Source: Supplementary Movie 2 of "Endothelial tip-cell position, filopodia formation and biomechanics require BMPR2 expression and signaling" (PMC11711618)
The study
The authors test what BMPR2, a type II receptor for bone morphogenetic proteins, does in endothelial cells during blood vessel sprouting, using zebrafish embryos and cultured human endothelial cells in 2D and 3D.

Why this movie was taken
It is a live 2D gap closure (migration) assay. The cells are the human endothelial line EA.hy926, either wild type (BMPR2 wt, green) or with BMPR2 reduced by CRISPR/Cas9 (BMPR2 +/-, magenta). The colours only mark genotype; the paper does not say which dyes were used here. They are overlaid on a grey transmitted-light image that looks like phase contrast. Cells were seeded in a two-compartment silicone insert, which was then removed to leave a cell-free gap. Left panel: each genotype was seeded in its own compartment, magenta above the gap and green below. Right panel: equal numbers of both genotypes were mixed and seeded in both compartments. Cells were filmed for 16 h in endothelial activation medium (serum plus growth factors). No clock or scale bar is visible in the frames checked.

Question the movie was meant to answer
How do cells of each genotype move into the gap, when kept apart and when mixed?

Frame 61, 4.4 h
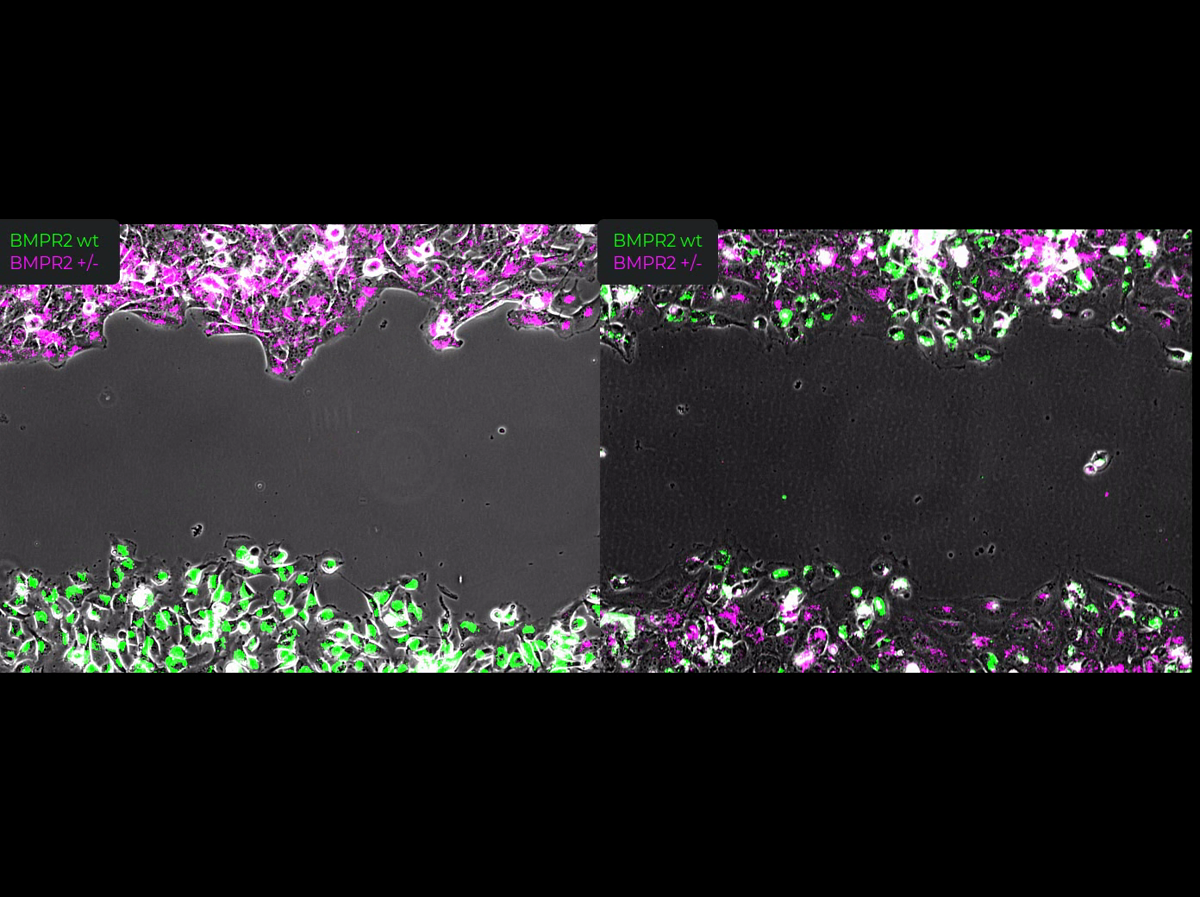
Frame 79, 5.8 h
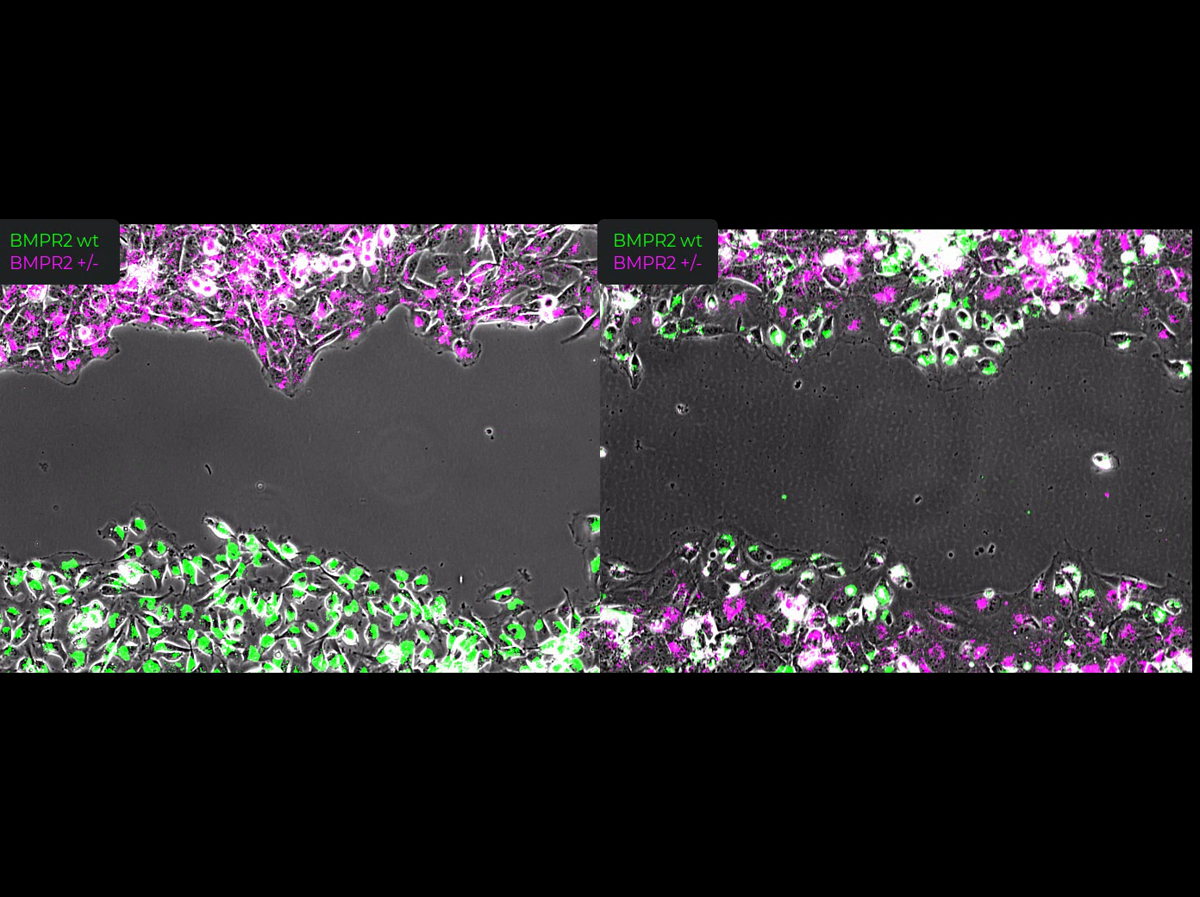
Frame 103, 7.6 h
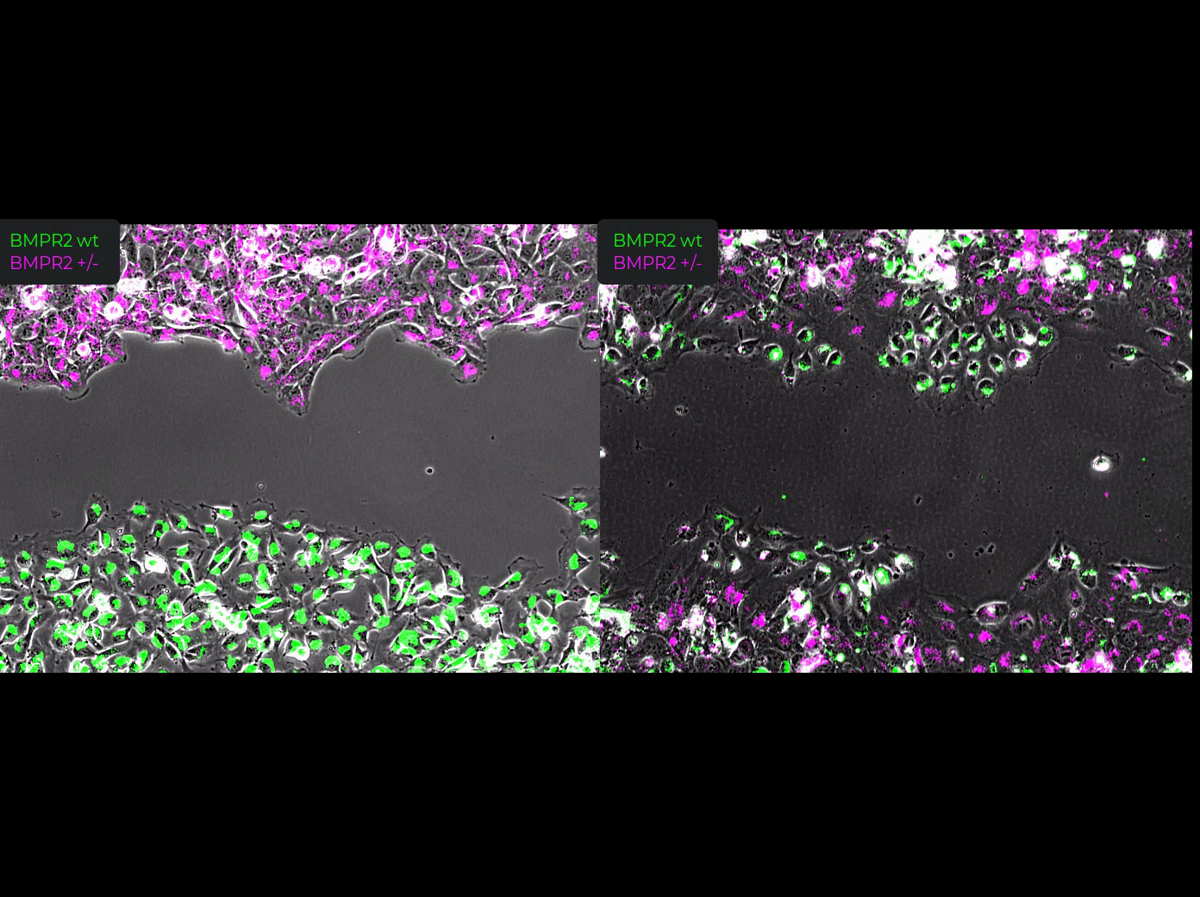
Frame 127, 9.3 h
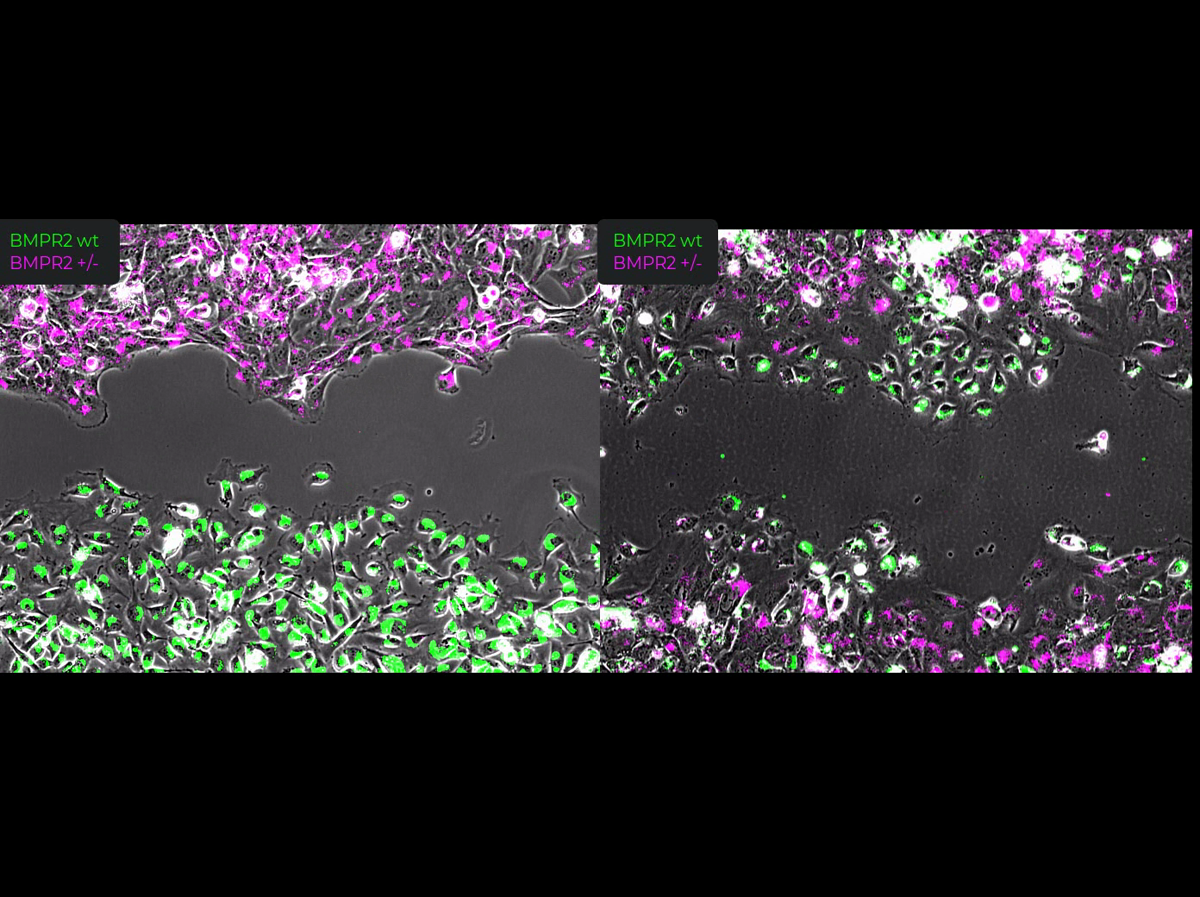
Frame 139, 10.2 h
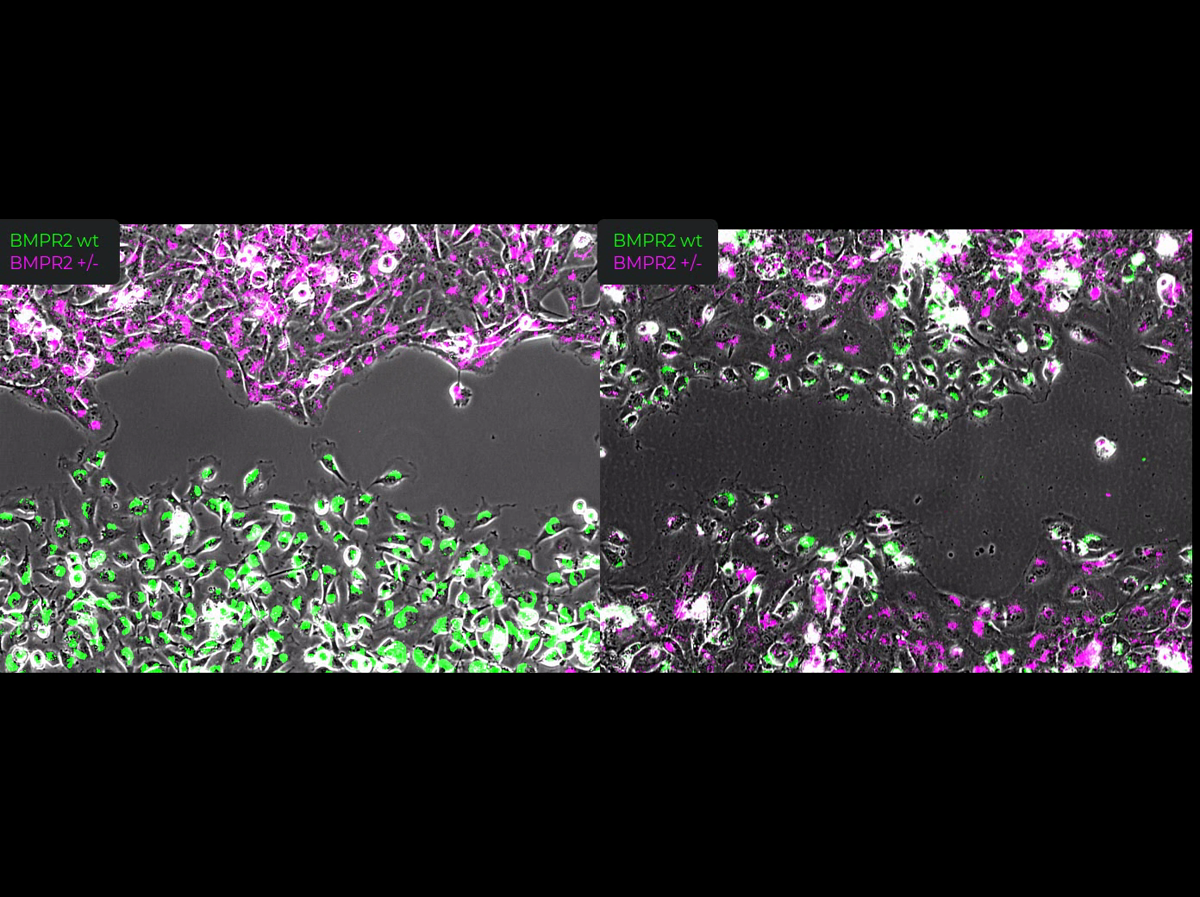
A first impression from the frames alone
One mixed bay lined by BMPR2 +/- cells almost stops while groups on both sides advance. Seen: the bay gains little after about 4.4 h and by 16.0 h faces the widest open gap, although cells on both sides move well forward. Bare substrate is available, so lack of space does not explain it. Inference: rim tension, sideways pulling by the advancing groups, few leader-competent cells, or poor local attachment could hold it. If genotype-dependent, a mosaic endothelium might close worse than either pure population. This is one bay in one field.

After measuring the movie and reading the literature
Mutant-lined bay lags while neighbouring groups advance
In a mixed endothelial sheet closing a gap, one of three stretches edged mainly by BMPR2-reduced cells gained almost no ground while groups containing normal cells on both sides moved several times further; with one such bay in one field the cause cannot be assigned.

The decisive tests (replicate mixed fields, a 2D dye swap, force measurement) cannot be run on this material, and a density count went against my first explanation.

The bay itself is real: one bay, one mixed field. On the lower mixed margin a stretch about 100 px wide, edged by magenta BMPR2 +/- cells, lies between two groups containing wild-type cells. From 4.4 to 13.3 h its rim gains about 8 px, the left and right groups 62 and 54 px. At 16 h the gap is widest there, 113 px. Fixed debris rules out drift. The movie holds 37 distinct images, each shown six times.

"Almost stops" needs refining. The rim falls back about 10 px at about 6.7-8 h as one magenta rim cell rounds up, then creeps forward. That explains the retreat, not the long lag.

Genotype alone does not stop cells. Magenta tracks in the bay move at 0.6-1.3 px/h, those elsewhere on the same margin at 3.4-4.5 px/h, in 18 of 18 settings. Three of three bays in the pure +/- margin advanced 35-71 px over the same hours, one after a pause. Of two other magenta-lined mixed stretches, one gained about 70-75 px by 13.3 h and one was slow until about 10 h; both were then covered by cells from the side. Smooth concave rims are therefore not enough to stall; in MDCK concave edges move faster (PMC4510701).

Few bright piled cells lie behind the bay, but labelled cells there are as dense as behind the flanks, 10-15 against 8-15 per 10,000 px2, and an equally dim stretch advanced. I therefore no longer favour low supply. The best remaining account, about 0.4, is weak protrusion by +/- cells over a stretch whose middle no side leader reaches. This is inference. Flank pulling, leader territories (PMC6110746), coating and chance remain; bay cells show little sideways drift.

Edge advance follows local wild-type fraction on the lower margin (rho 0.49, P 0.03, largely this bay) but not the upper (rho -0.06). The idea that a mosaic closes worse than either pure sheet is not excluded but is weak: separation of bay and pure-margin tracks depends on settings.

The paper already says wild-type cells precede +/- cells here and draws a concave contractile mutant edge. In what I read and viewed it does not show this bay. Movie 5 cannot test it.

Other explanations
1. Low density or thin supply: 0.15. For: few bright piled cells behind the bay (0.06, 0.006, 0.05 at 0.4, 4.4, 8.9 h; left group 0.20, 0.07, 0.17; pure +/- bays 0.09-0.28). Against: labelled cells per 10,000 px2 within 60 px are 10-15 in the bay, 8-13 behind the left group, 10-15 behind the right group, 10-24 in pure +/- bays; the lower-left stretch is equally dim (0.09, 0.02, 0.03) and falls to 5-12 cells after the start, yet advances. Label spots are a proxy; nuclei were not counted.
2. Flank pulling or leader territory: 0.2. For: cells at the left side elongate toward the left group by 16 h; leader spacing near 160 um in MDCK/HaCaT (PMC6110746). Against: little net sideways drift of bay cells (median 0.32 px/h); no force data.
3. Local coating defect or chance: 0.15. For: one bay. Against: neighbours enter from the sides and the rim creeps.
4. Contractile rim: 0.07. For: smooth arc. Against: smooth arcs in the pure +/- margin advance; MDCK concave bays move faster (PMC4510701).
5. Rounded rim cell: explains only the 6.7-8 h retreat; 0.03 as whole cause. Division not resolved.
6. Drift or imaging artefact: under 0.01.

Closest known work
Nearest: PMC11711618 (source, opened): same movie; wild type leads, +/- lags. Left as new: only that one mixed stretch stays nearly still while the same genotype moves elsewhere on that margin.
PMC6110746 (opened): a leader's territory is set by force transmission; mosaics with merlin-depleted cells; not BMPR2, no stalled bay.
PMC4510701 (opened): MDCK gap edges, concave bays faster; here a wide concave bay is slower.
PMC4776176 (opened): endothelial leaders tied to followers by peripheral actin cables; no mutant mosaic.
PMC12527913 (opened): curvature decides crawling or purse-string in MDCK.
Searches gave nothing closer; titles and abstracts only.

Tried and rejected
Low cell supply as main cause (my earlier choice): rejected after counting labelled cells, which are not fewer behind the bay than behind the flanks. Edge speed against local genotype: not proof, since the two margins disagree and cells enter columns sideways. Late contour values in the bay: debris. Pure-margin tracks: fragmentary, parameter-dependent. Micrometres not given: no scale bar.

